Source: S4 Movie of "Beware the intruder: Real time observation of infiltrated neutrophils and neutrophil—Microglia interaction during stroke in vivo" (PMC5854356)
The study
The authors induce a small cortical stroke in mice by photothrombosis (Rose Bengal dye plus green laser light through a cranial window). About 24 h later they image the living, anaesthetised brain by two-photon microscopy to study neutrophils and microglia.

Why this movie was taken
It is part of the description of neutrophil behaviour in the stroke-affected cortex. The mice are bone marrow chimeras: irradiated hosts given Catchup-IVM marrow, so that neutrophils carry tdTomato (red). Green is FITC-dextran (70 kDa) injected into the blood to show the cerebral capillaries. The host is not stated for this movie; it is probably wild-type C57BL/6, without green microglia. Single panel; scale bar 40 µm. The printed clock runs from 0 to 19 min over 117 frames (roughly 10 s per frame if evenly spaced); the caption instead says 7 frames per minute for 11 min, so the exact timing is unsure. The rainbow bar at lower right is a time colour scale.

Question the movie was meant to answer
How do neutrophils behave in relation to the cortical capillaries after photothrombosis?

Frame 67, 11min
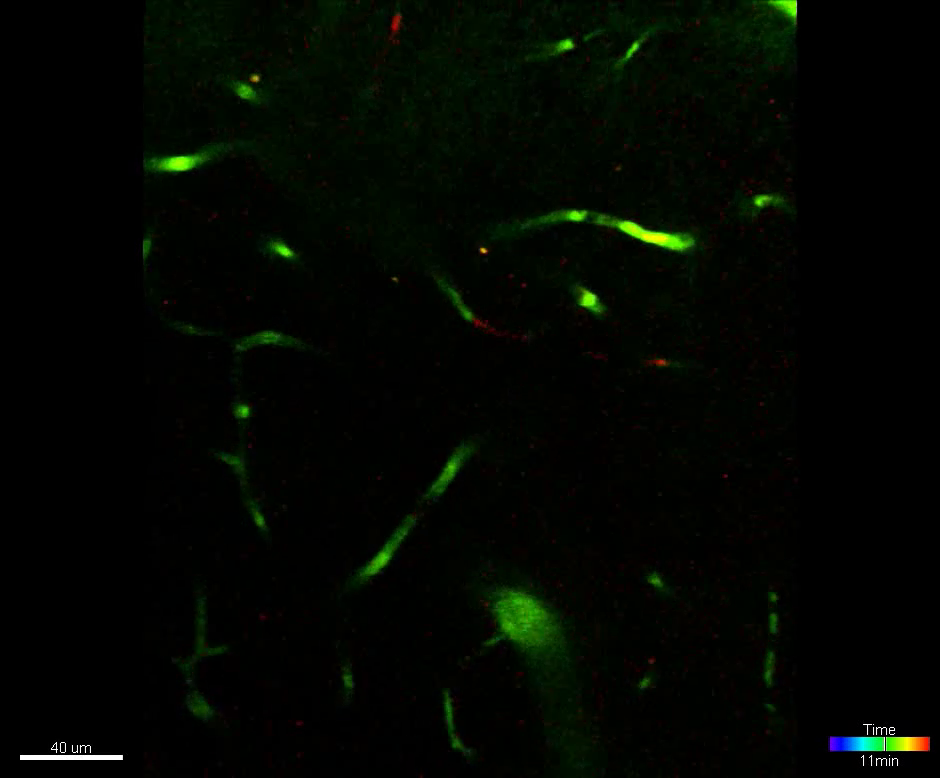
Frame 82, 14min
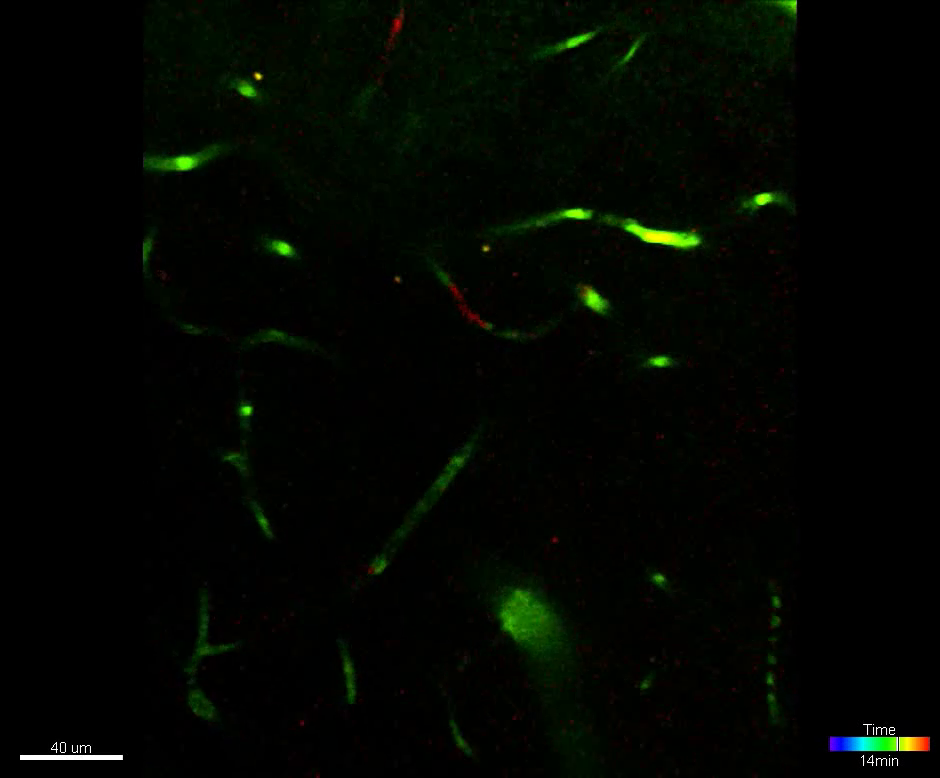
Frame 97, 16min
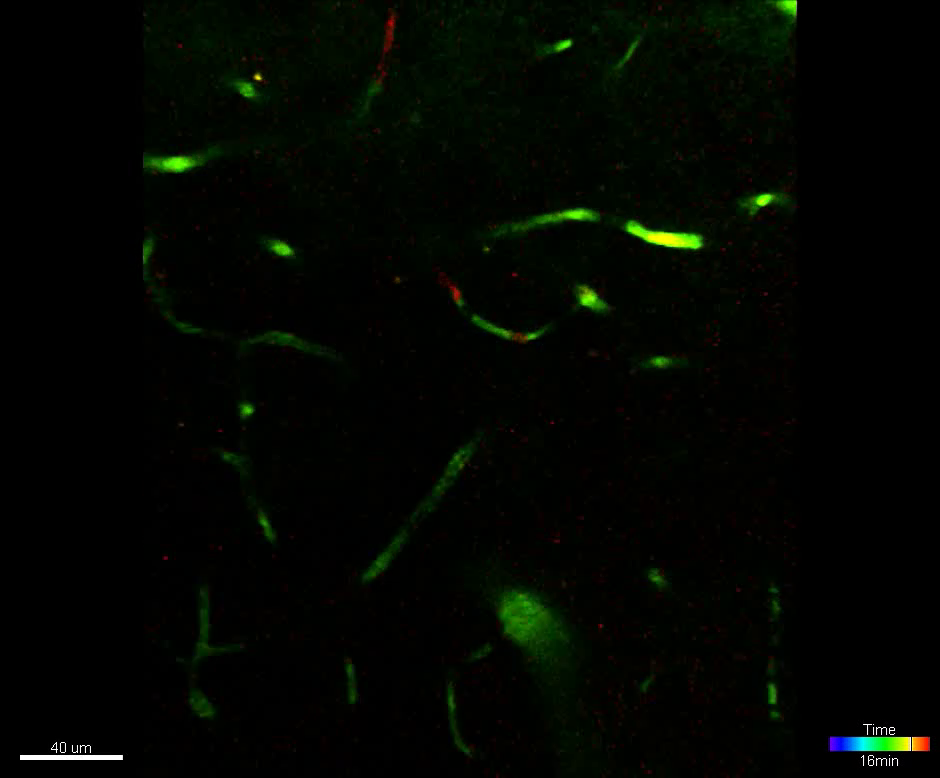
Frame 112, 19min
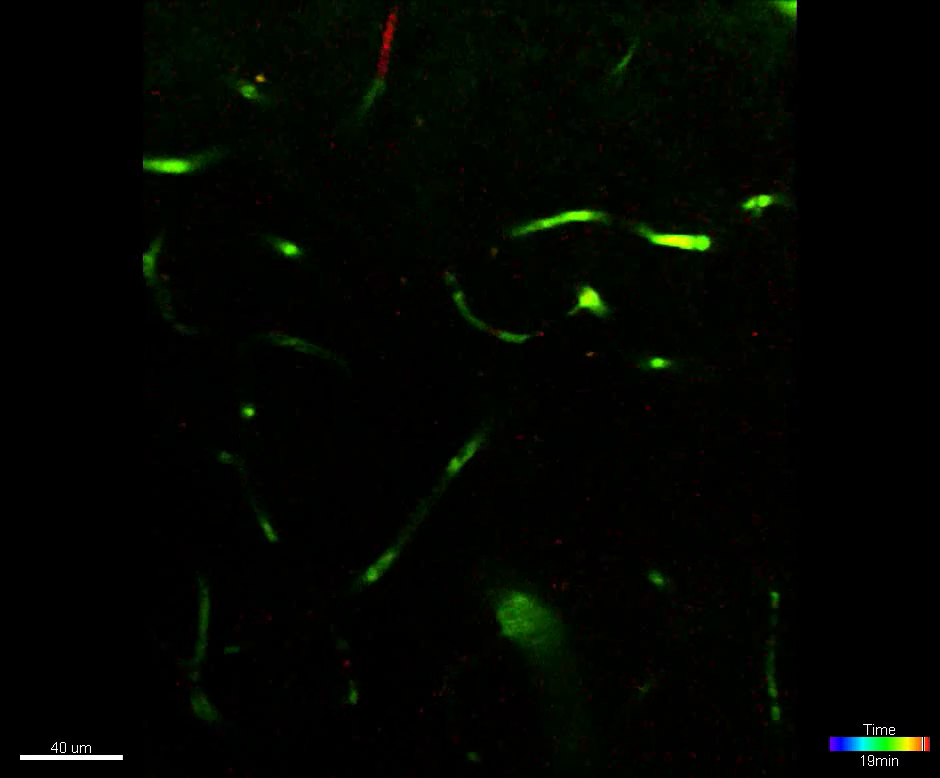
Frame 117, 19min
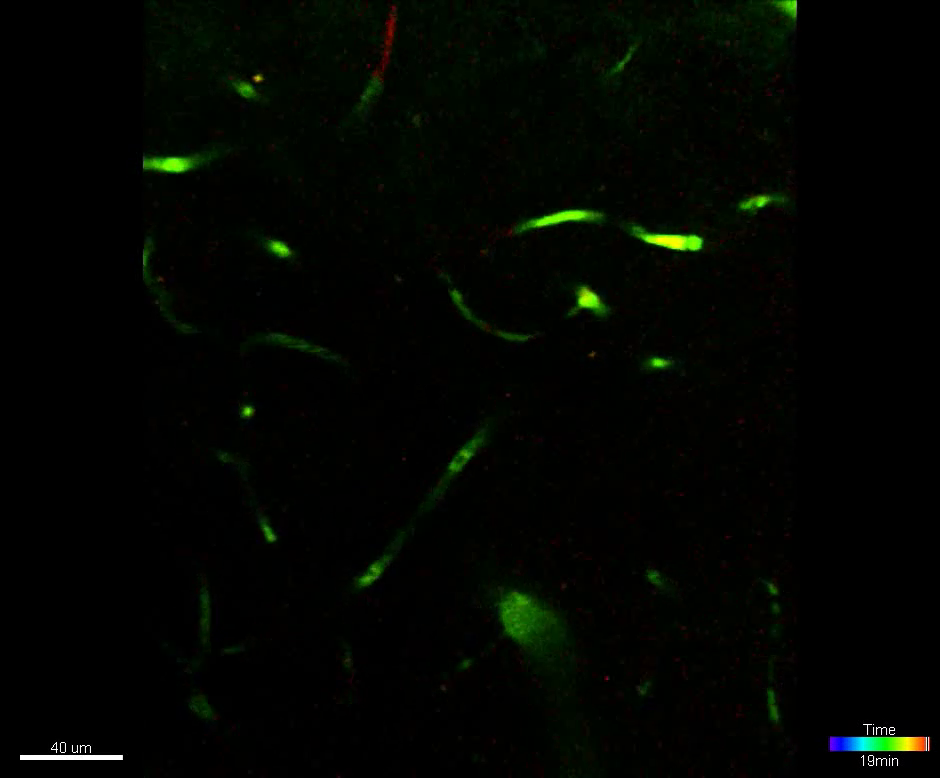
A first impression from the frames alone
A small tdTomato remnant or partial cell appears where the neutrophil's tip had paused, and plasma seems to pass it. Seen: as the first neutrophil withdraws, a much smaller tdTomato signal appears on the floor near the place its tip held. It overlaps FITC-dextran instead of cleanly excluding it. It stays put while the first cell retreats and the plasma between them lengthens, then slides the same way. Inference: if the retreating cell fills the tube, plasma filling that growing gap must get past the small body, so it probably does not seal the lumen. It could be a second neutrophil partly in the section, or a membrane fragment or tether left on the endothelium. Neutrophils are known to shed trails and fragments in other inflamed tissues. Against a fragment: the spot is not obvious in the frames just after the tip left, though the floor was dim then.

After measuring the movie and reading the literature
Red speck probably preceded the neutrophil
In one brain capillary, a small, faintly red body that seems to be left behind when a neutrophil backs out was probably already there before the cell arrived, although it was too faint to follow without a break in between.

As a neutrophil backs out of a U-shaped capillary, a small red mark appears on the floor near where its tip had rested. Did the cell leave a piece behind? This is one body in one capillary, and the evidence has a hole: in frames 42-79 the body is too faint to follow, so the link between early and late sightings is inferred.

The mark is real. In 17 of 17 sampled frames from 85 to 117, a narrow dip in the dextran carries red at 0.88-2.29 times the green. Flanking plasma reads 0.19-0.41 and red-free gaps 0.11-0.40. It is about 6 µm long, with 8-19% of the neutrophil's in-plane red, and it displaces much of the dextran.

It is probably not a remnant. A fainter spot with a similar signature is in the left arm before the cell enters: 9 of 9 sampled frames from 3 to 19. As the cell comes in, green sliver, red-free dark gap, bright plasma and faint red body move ahead of it in that order. From frame 18 to 32 gap and body travel at 1.29 and 1.20 µm per frame. When the column reverses, weak red re-enters from the junction side and the order is unchanged. A dark gap and plasma separate cell and body.

Some measurements cut the other way. The late body is two to four times brighter than the early one, which could be focus or could be a different object. In frames 79-83 a weak red residual lies between cell and floor; I read it as blur, but a short-lived thread is not excluded. In frames 84-90 the mean shows none.

That plasma passes the body is untested. The separation from the dark gap shrinks from 17.6 to 7.5 µm on the way in and grows by 12 µm on the way out, once each. A body that holds briefly in a leaky lumen would do this; so would leak past the neutrophil, a hidden branch, or changing calibre or depth.

What the body is also stays open. Its red-green ratio overlaps that of fixed autofluorescent specks, so tdTomato is not proven.

The paper says only that neutrophils plug or squeeze through capillaries; none of its figures or supplements shows the body. Shed trails and cytoplasts are known elsewhere, and so are neutrophil stalls after stroke. What remains is a single case, useful mainly as a caution against reading a shed fragment here. A z-stack with a nuclear dye would decide.

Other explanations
1. A different object from the early one, arriving from the junction side: about 18%. For: 37 poorly visible frames; late body 2-4 times brighter; diffuse red at s=128-152 in frame 78. Against: same signature, same place in the train. It would still not be a remnant of this cell.

2. Fragment or tether shed by this neutrophil at its resting tip: about 10%. For: reappears near the tip's resting place (tip 122-130 px, body 115-126); weak residual red in frames 79-83. Against: a like body beforehand; dark gap and plasma in between; arrival from the junction side; mean excess between them 0.3 at f84 and -0.7 to -1.9 at f85, 86, 88 and 90, though single-pixel maxima there still reach 5.6-10.3.

3. Bleed-through or display artefact: about 2%. Against: red-free gaps 0.11-0.40 (11 readings), body up to 2.29.

WHAT THE BODY IS (a separate question, untested): anucleate neutrophil piece formed earlier, edge of a second tdTomato cell, or autofluorescent or Rose Bengal-stained debris or platelet clump (last group about 20%). Three fixed specks have median R/G 1.18-1.46 (single readings 0.70-2.35), so the body's 0.88-2.29 overlaps them; the neutrophil reads 11.9. Plasma blur lowers the body's ratio by an unknown amount. Red dominance therefore does not prove tdTomato.

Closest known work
Nearest opened: PMC7806483 (passages): trails form when a migrating neutrophil's elongated uropod detaches. Same: a small body derived from a neutrophil. Differs: here a like body precedes the cell.

PMC13419584 (preprint, passages): anucleate neutrophil cytoplasts in inflamed lung capillaries, 35% of neutrophils. Same: possible identity for a small labelled capillary body. Differs: lung, LPS, nuclear dye, motile.

PMC13334891 (review, passages): neutrophils cause most capillary stalls after experimental stroke, erythrocytes most of the rest. Differs: no small labelled body followed through a reversal in the passages read.

PMC5854356 (source): plugging and squeezing only.

Abstracts only, not opened: PMC8230032, PMC9800741, PMC7753044.

What is left as new: one small red body apparently carried in and out of a cortical capillary ahead of a neutrophil, n = 1. The literature search was limited, so absence from print is not claimed.

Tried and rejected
Bleed-through or chroma blur: rejected by plasma and red-free-gap controls. No red-free dark gap inside this same vessel was measured in frames 1-18, so the early control rests on plasma floor and 4 gaps in another capillary.
Repeated frames: all 117 hashes differ.
Drift: at most about 0.7 px after frame 76, sampled every fifth frame; larger shifts with focus change near frames 19-20 and 34-36.
Thread: no mean excess in frames 84-90; inconclusive in 79-83.
Tracking: windows were hand-seeded; ambiguous after about frame 42; tip finder failed at frames 21, 23 and 94.
Second example: none clear in whole-field red-excess projections, but averaging would hide small moving bodies.
On review: lowered the main probability from 80% to 70%; withdrew the claim that the body is redder than the autofluorescent specks; replaced the 18-38 speed fit, which spans a position jump, by end-to-end values for 18-32. All 40 calls were used, so no test was added.

